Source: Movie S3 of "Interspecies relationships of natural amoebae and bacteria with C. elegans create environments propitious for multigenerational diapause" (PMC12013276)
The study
The authors isolated four bacteria and an amoeba, Tetramitus, from an urban moss and soil sample in Chile, grew them together with the nematode C. elegans, and followed how the organisms live together over many nematode generations.

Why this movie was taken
It is part of the tests of how the nematode and the amoeba interact directly. Non-anaesthetised C. elegans were mounted with bacteria and Tetramitus on an agarose pad under a coverslip and filmed by transmitted light (DIC optics; related counts were made at 400x). There is no fluorescent marker; the brown tone is not a signal. Single panel, no labels. The amoeba occurs as immobile cysts and as trophozoites that move over the substrate; the paper calls round forms "spheres". The nematode strain and age, the bacteria on this pad, the frame interval and the scale are not stated; no clock or scale bar is visible in the frames supplied. About half of the file's frames are duplicates.

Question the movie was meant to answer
What happens when a nematode meets motile and non-motile amoebae?

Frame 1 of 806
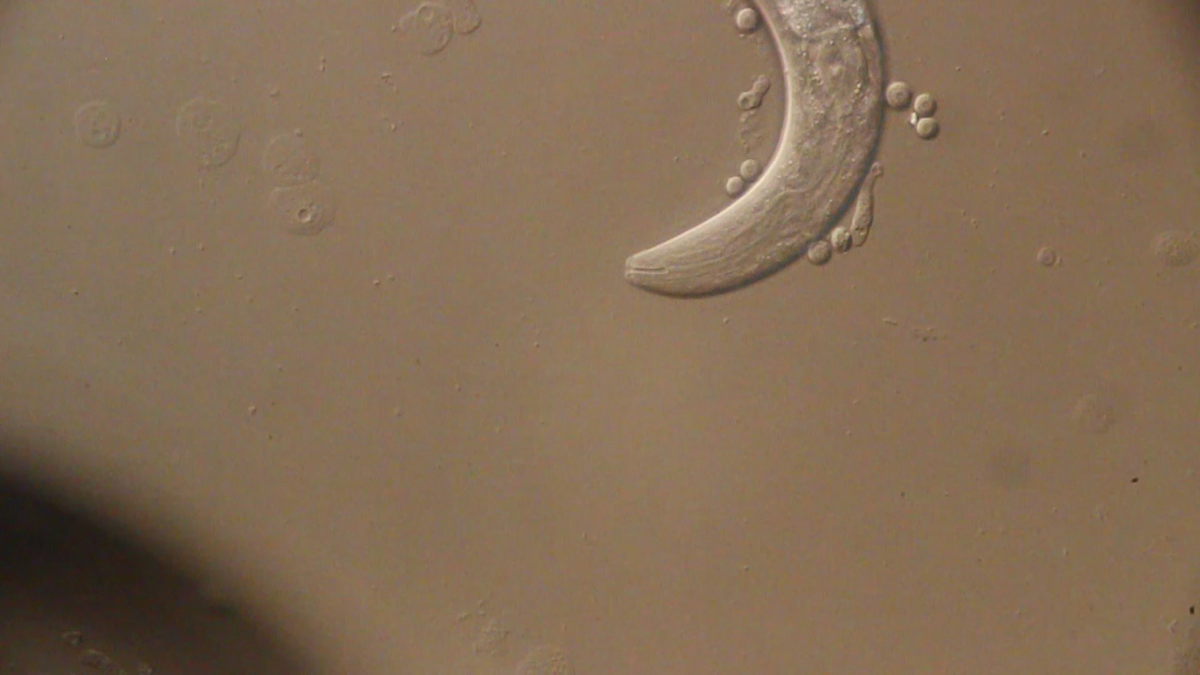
Two bacteria-eaters share this agarose pad: the nematode *C. elegans* and the amoeba *Tetramitus*. The worm bends by contracting dorsal and ventral body-wall muscle against its pressurised, cuticle-covered body. It feeds by pumping its muscular pharynx, which draws in particles small enough to pass the mouth and crushes them in the grinder. *Tetramitus* trophozoites crawl by actin-driven pseudopods and engulf bacteria, while cysts are walled and immobile. The two could therefore compete, ignore each other, or become prey, and the movie tests what contact does, with the worm unanaesthetised and free to respond.

Now the worm lies in a smooth bend with what is probably its head in view: the blunt tip carries a narrow slit consistent with the buccal cavity, and granular tissue, likely intestine, begins farther back. Compact round cells, the paper's spheres and possibly cysts, sit against or close to both flanks, beside an elongated cell on the outer curve that is probably a trophozoite. Fainter, flattened cells ahead of and around the worm, some with an internal round body (nucleus or vacuole), are probably trophozoites spread on the substrate. No amoeba lies at the mouth, and the cuticle outline looks intact. One frame cannot show which cells are motile, or whether those along the body adhere, were pushed there or gathered there.

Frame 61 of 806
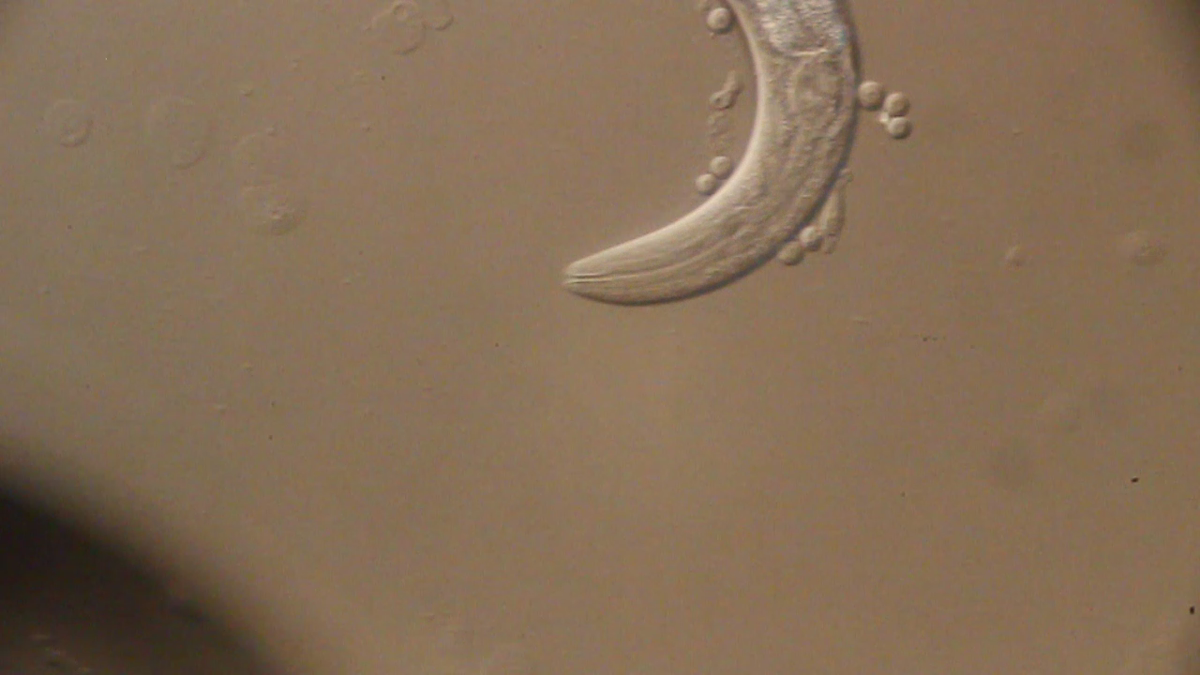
The worm sweeps its head from side to side while the body behind advances only slightly. The head curls toward the inside of the bend, swings out beyond its starting line, then partly returns. Alternating contraction of dorsal and ventral neck muscle, probably driven by head motor circuits, would produce this exploratory movement. The mouth touches no amoeba, so this is not a visible contact response.

The mouth leading into a straight lumen, and an oval structure consistent with the terminal pharyngeal bulb just ahead of the granular intestine, strengthen the identification of the head. The pharynx also pumps: its lumen widens and narrows about once every 12 frames, as expected when radial pharyngeal muscle contracts to open it and relaxes to close it (PMC6499512). With no amoeba at the mouth, the worm is probably taking in fluid and any bacteria in it.

The whole field shifts together late on. Allowing for that, the bulb and head tip have slipped a little forward while the flanking spheres have kept their places, so these cells are probably resting beside the worm, not carried along on its cuticle. Neither they nor the elongated presumed trophozoite clearly crawls, though softer focus hides small shape changes.

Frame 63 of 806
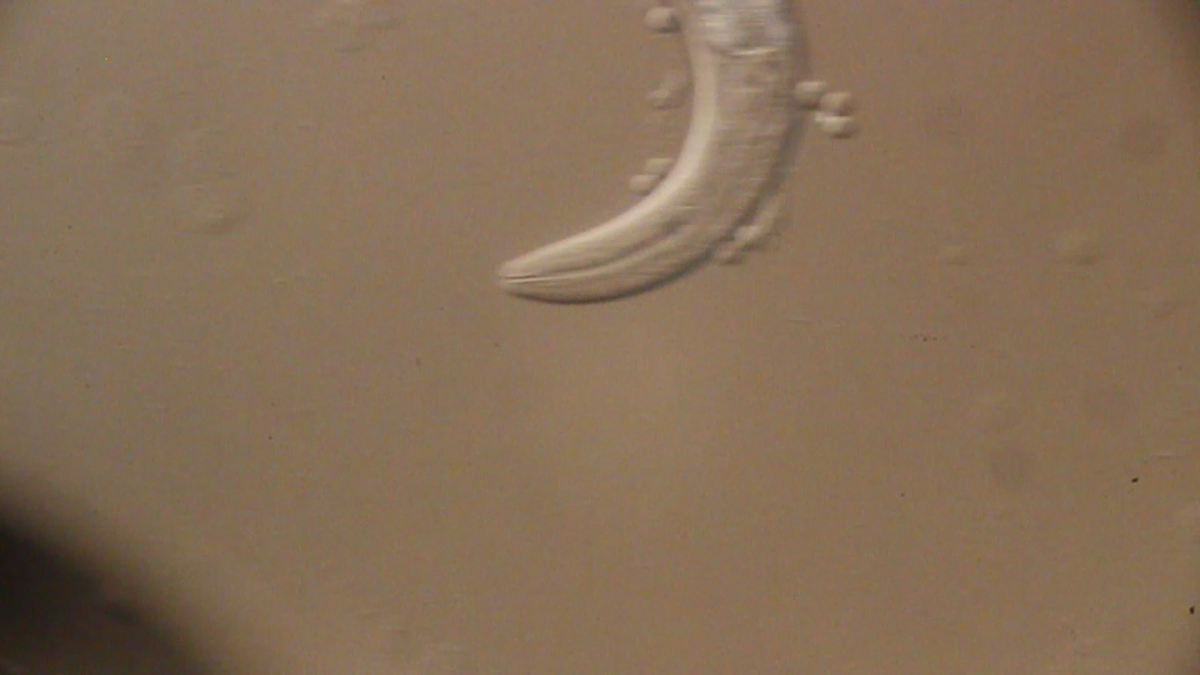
Neither the worm nor the amoebae visibly changed over these two frames. The worm, the spheres along its flanks and the distant flattened cells are all displaced together by nearly the same amount, so the pad was moved under the objective and the worm did not crawl. The worm holds its bend, and any extra advance of its head tip is too small to separate from the motion smear, which also stretches the spheres sideways and should not be read as amoebae changing shape.

The spheres keep their spacing from the cuticle and from one another, but an interval this short cannot tell adhesion from simply lying alongside. The pharyngeal lumen still runs straight back from the mouth with no amoeba at its entrance. There is no sign yet of feeding on amoebae, or of the worm withdrawing from those it touches.

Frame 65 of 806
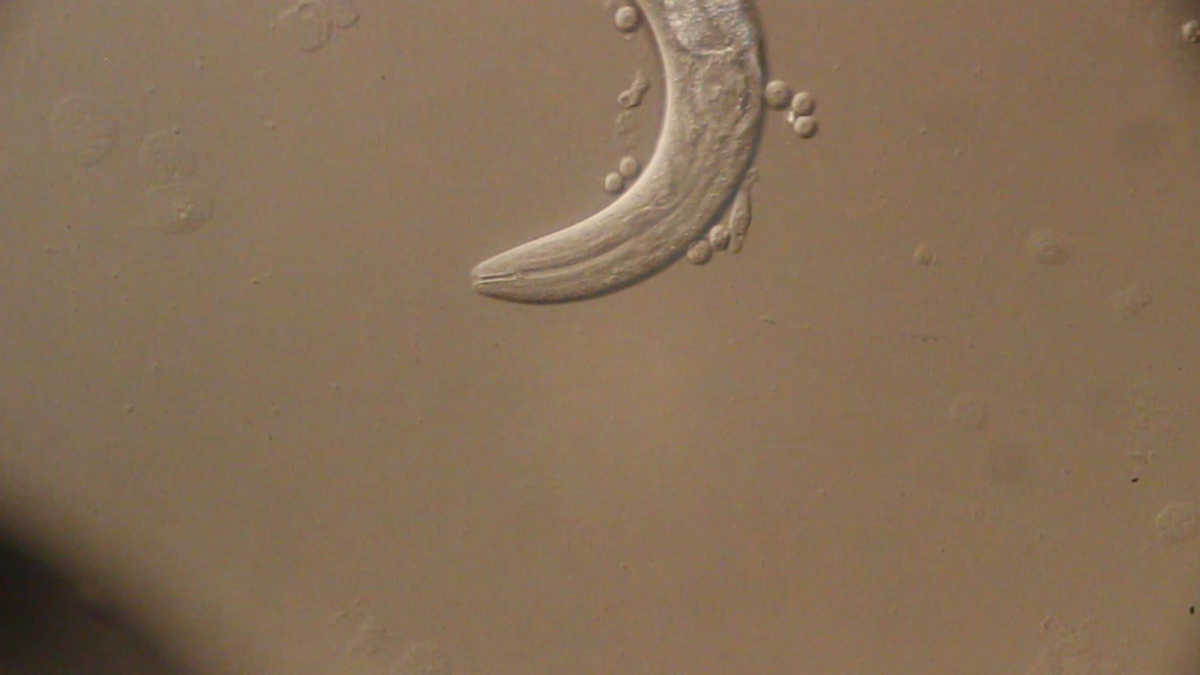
Neither the worm nor the amoebae visibly changed. Worm, spheres and distant flattened cells shift together again as the pad moves, and the head keeps its bend, but sharper focus now shows the cells better.

The spheres have smooth, circular outlines, several with a central body that is probably the nucleus, as expected of cysts or rounded trophozoites; a cyst wall cannot be confirmed. The tapered, granular cell on the outer curve and an irregular cell beside the inner curve look like trophozoites, so both forms probably lie near the worm.

Some outer-curve spheres abut the cuticle, while the inner-curve pair sits across a narrow gap. That weakens adhesion as an explanation for the whole group, though it remains possible where cells touch. Each sphere is also several times wider than the visible buccal slit, so swallowing one whole would probably require the mouth to open wider or the cell to deform. None is at the mouth.

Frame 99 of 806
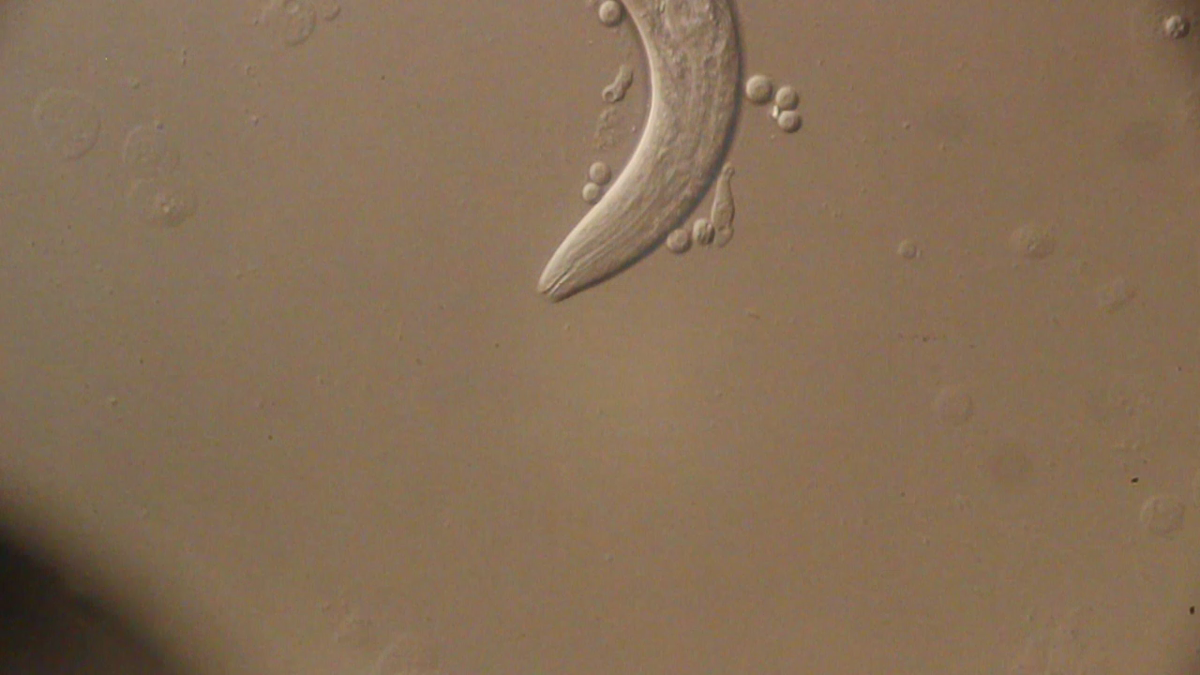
The worm is now backing up, sliding its front end tailward along the same bend by about three sphere diameters. The terminal bulb and intestine move back with the head tip, so this is a reversal and not just a head bend. The head keeps making small side-to-side movements, then swings toward the outer curve at the end. In *C. elegans*, command interneurons such as AVA reverse the direction of the body wave. The trigger here is unclear: no amoeba touches the mouth, so a spontaneous reversal is as likely as a response to flank contact.

The outer-curve spheres keep their spacing as the cuticle slips past, and a gap opens beside the cluster nearest the bulb, which argues against firm adhesion there. The inner pair shifts headward by about one cell diameter, opposite to the worm's retreat, probably nudged by the moving flank or displaced fluid. The elongated presumed trophozoite stays put; its outline changes slightly, but crawling is not established.

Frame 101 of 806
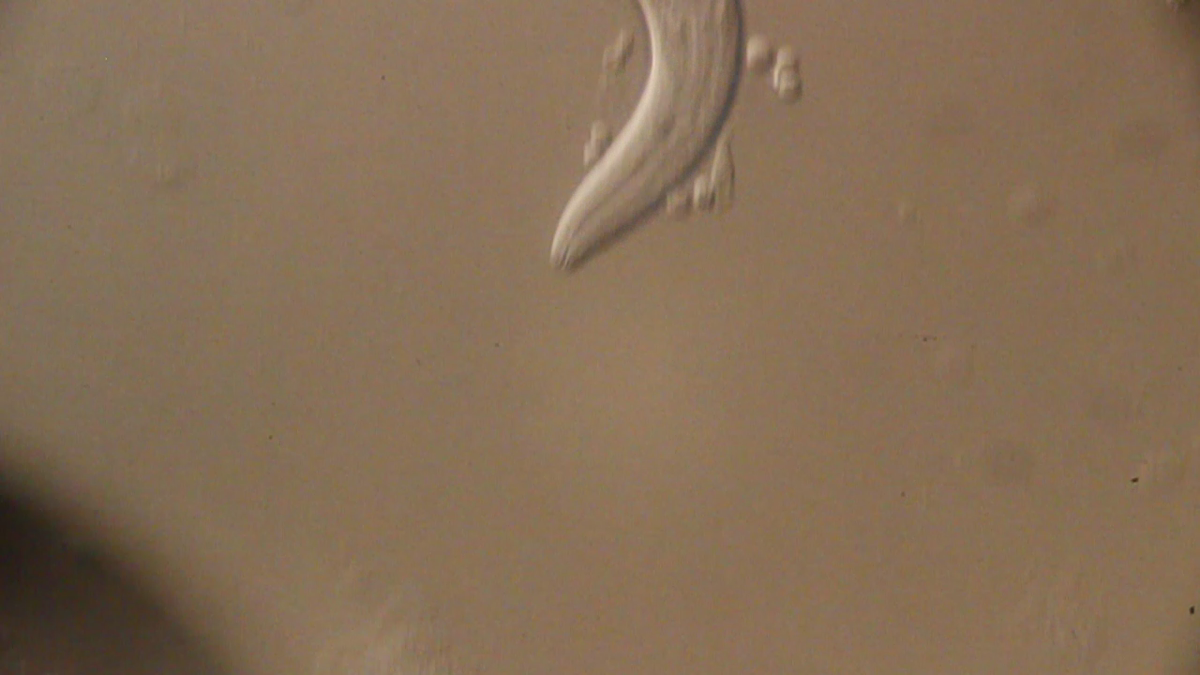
The worm swings its head tip further toward the outer curve while still backing up. The spheres and the elongated presumed trophozoite all shift together by nearly the same amount as the pad moves. Measured against them, the head tip moves mostly sideways, but texture in the body behind probably slips slightly tailward, so the reversal continues under the swing. The front of the worm now has a slight S-shape, as expected if neck muscle on the outer-curve side shortens while the body behind keeps its original bend. A head swing like this can begin a change of heading during or after a reversal, but the body has not yet followed.

The amoebae show no visible response: the spheres keep their spacing, and motion smear and softer focus explain the stretched outlines and the fading of the flattened cells. No amoeba is at the mouth, so the swing is not a visible response to contact there.

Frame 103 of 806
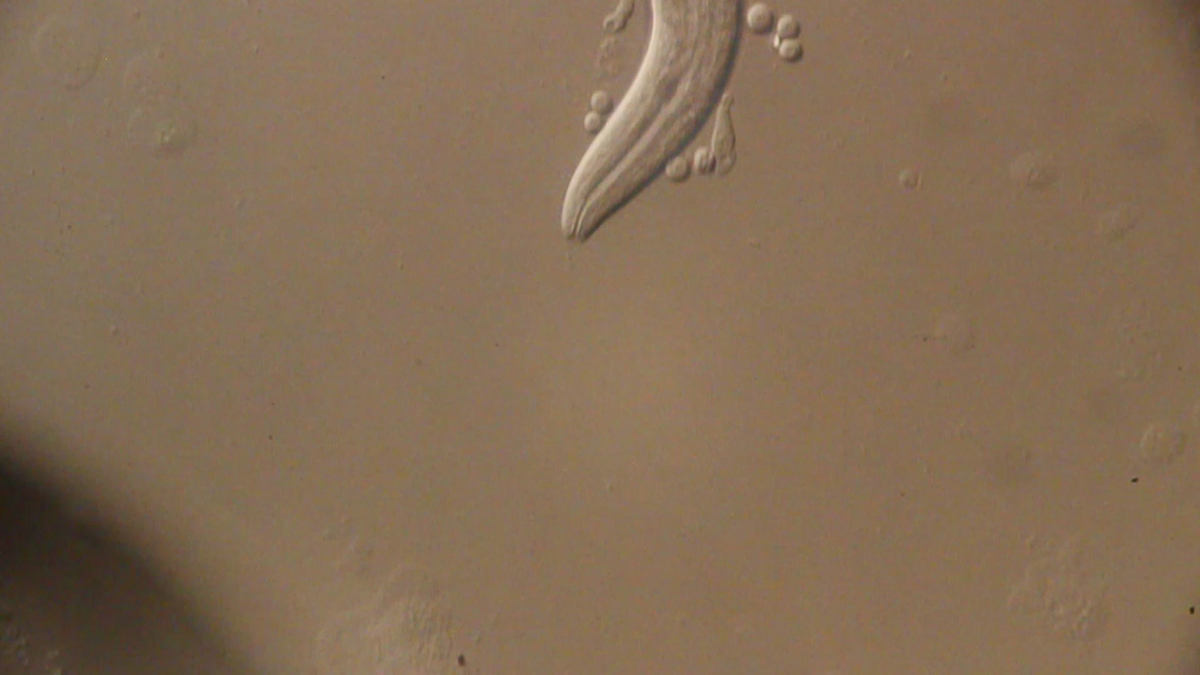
The worm continues its head swing toward the outer curve while its body goes on slipping slowly tailward, so the reversal has not ended. The amoebae on both flanks shift together with the pad. Measured against them, the head tip moves a little further, almost purely sideways, as continued shortening of outer-curve neck muscle would produce. The pharyngeal lumen is open and in sharper focus, and it bends with the tip near the mouth, so the turn is concentrated in the front of the head. The body has still not followed it into a new heading.

The elongated cell now shows a narrow, knobbed end and a broad end with a clear, rounded lobe beside the spheres. This fits a polarised trophozoite with a granule-free pseudopod in front and a trailing tail, although an overlapping cell could look similar and no crawling is established. The spheres are round again and the distant flattened cells are visible, confirming that their earlier distortion and fading were imaging effects. No amoeba is at the mouth.

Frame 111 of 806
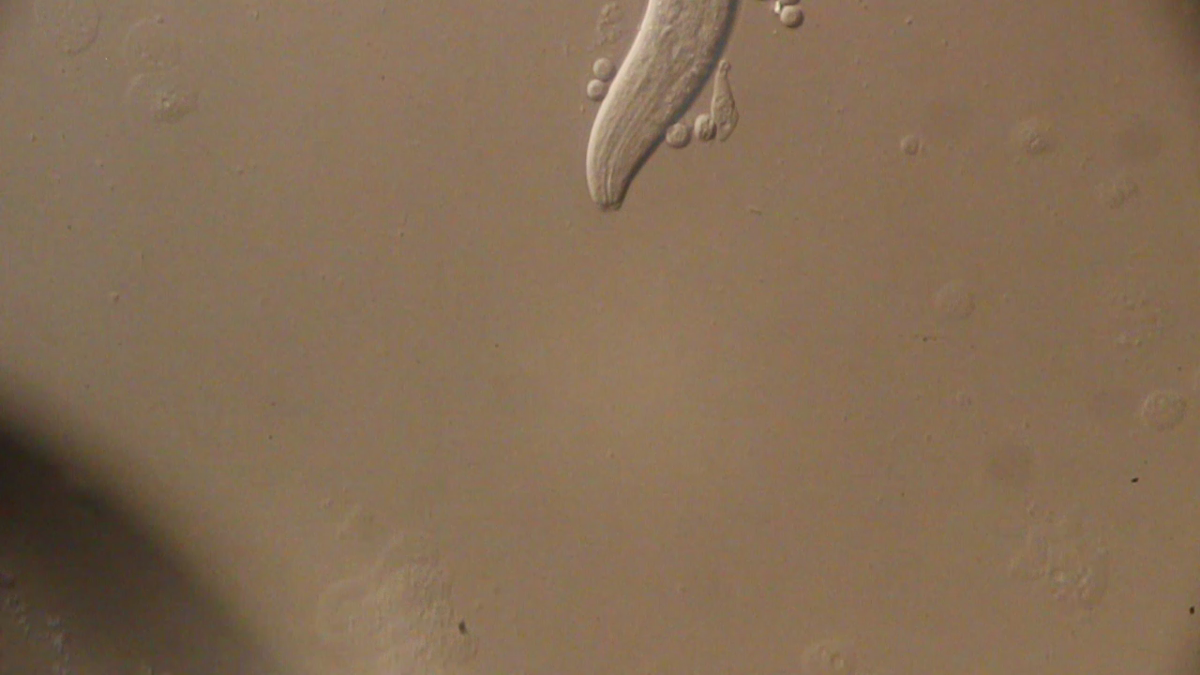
The worm bends its head further toward the outer curve while backing up slowly, by about half a sphere diameter. Measured against the spheres, the head tip moves almost purely sideways because the swing carries it outward as the body draws it back. The neck's inner-curve side is now convex and its outer-curve side concave just ahead of the spheres. This deepens the S-shape, as expected if outer-curve neck muscle keeps shortening while the opposite muscle lengthens. The body behind holds its earlier bend, so the swing has not yet become a change of heading; it could equally be continued exploration.

The outer-curve spheres and inner pair stay put as the head moves, so they are neither dragged along nor visibly disturbed. The elongated presumed trophozoite keeps its narrow end in place, but its broad end spreads sideways as a clear margin while the neighbouring spheres look unchanged. This fits active pseudopod spreading, though the cell does not travel. The mouth remains clear of amoebae, so contact there is not visibly guiding the turn.

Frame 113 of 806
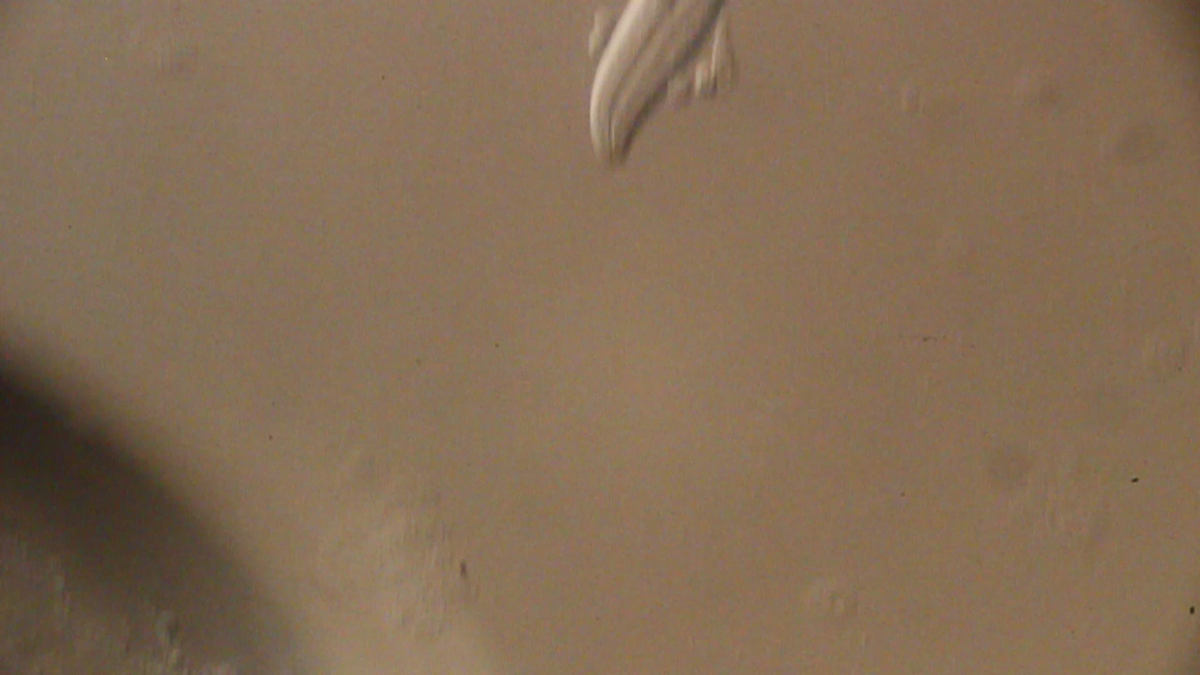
Neither the worm nor the amoebae visibly changed. The worm's head, the outer-curve spheres, the elongated presumed trophozoite and the distant flattened cells all shift in the same direction by nearly the same amount, so the pad was moved; any continued slow backing up is too small to separate from the motion smear. The worm keeps the S-shape at its front end, with the lines around the pharyngeal lumen still curving toward the outer curve. Neck muscle on that side therefore probably remains shortened.

The smear also draws out the spheres and blurs the presumed trophozoite's narrow end, so their altered outlines are not evidence of crawling or rounding. The broad, unfocused dark edge far from the worm moves along with the pad; it is probably part of the preparation, not an approaching organism. The worm's mouth remains clear of amoebae, leaving the outcome of mouth contact untested.

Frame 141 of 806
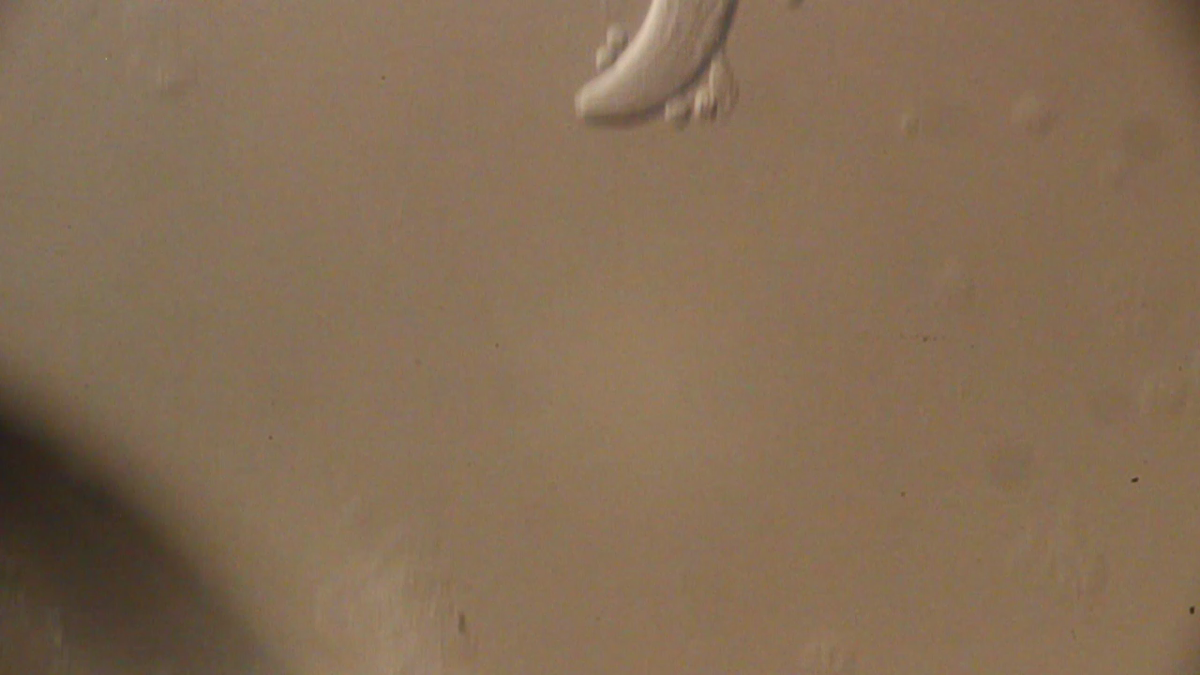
The worm reverses its head swing, bending back past straight toward the inner curve while still drawing slowly backward, by roughly one sphere diameter. Measured against the flanking spheres, the tip follows a fairly steady arc at a nearly constant distance from the outer-curve pair, but texture in the neck slips tailward past them, so a slow reversal accompanies the bend. Inner-curve neck muscle probably shortens while the opposite muscle relaxes. The S-shape is gone: head and body now curve the same way. The earlier outward swing did not lead to a new heading, which favours continued exploration.

The outer-curve spheres and elongated presumed trophozoite hold their places beside the now convex neck, and the inner pair shows no clear displacement, so the sweep neither carries them along nor visibly provokes crawling. Distant flattened cells also stay put while in focus; one has a distinct central body, either nucleus or vacuole. A granular clump far from the worm could be bacteria or spread amoebae. No amoeba is at the mouth, so feeding remains untested.

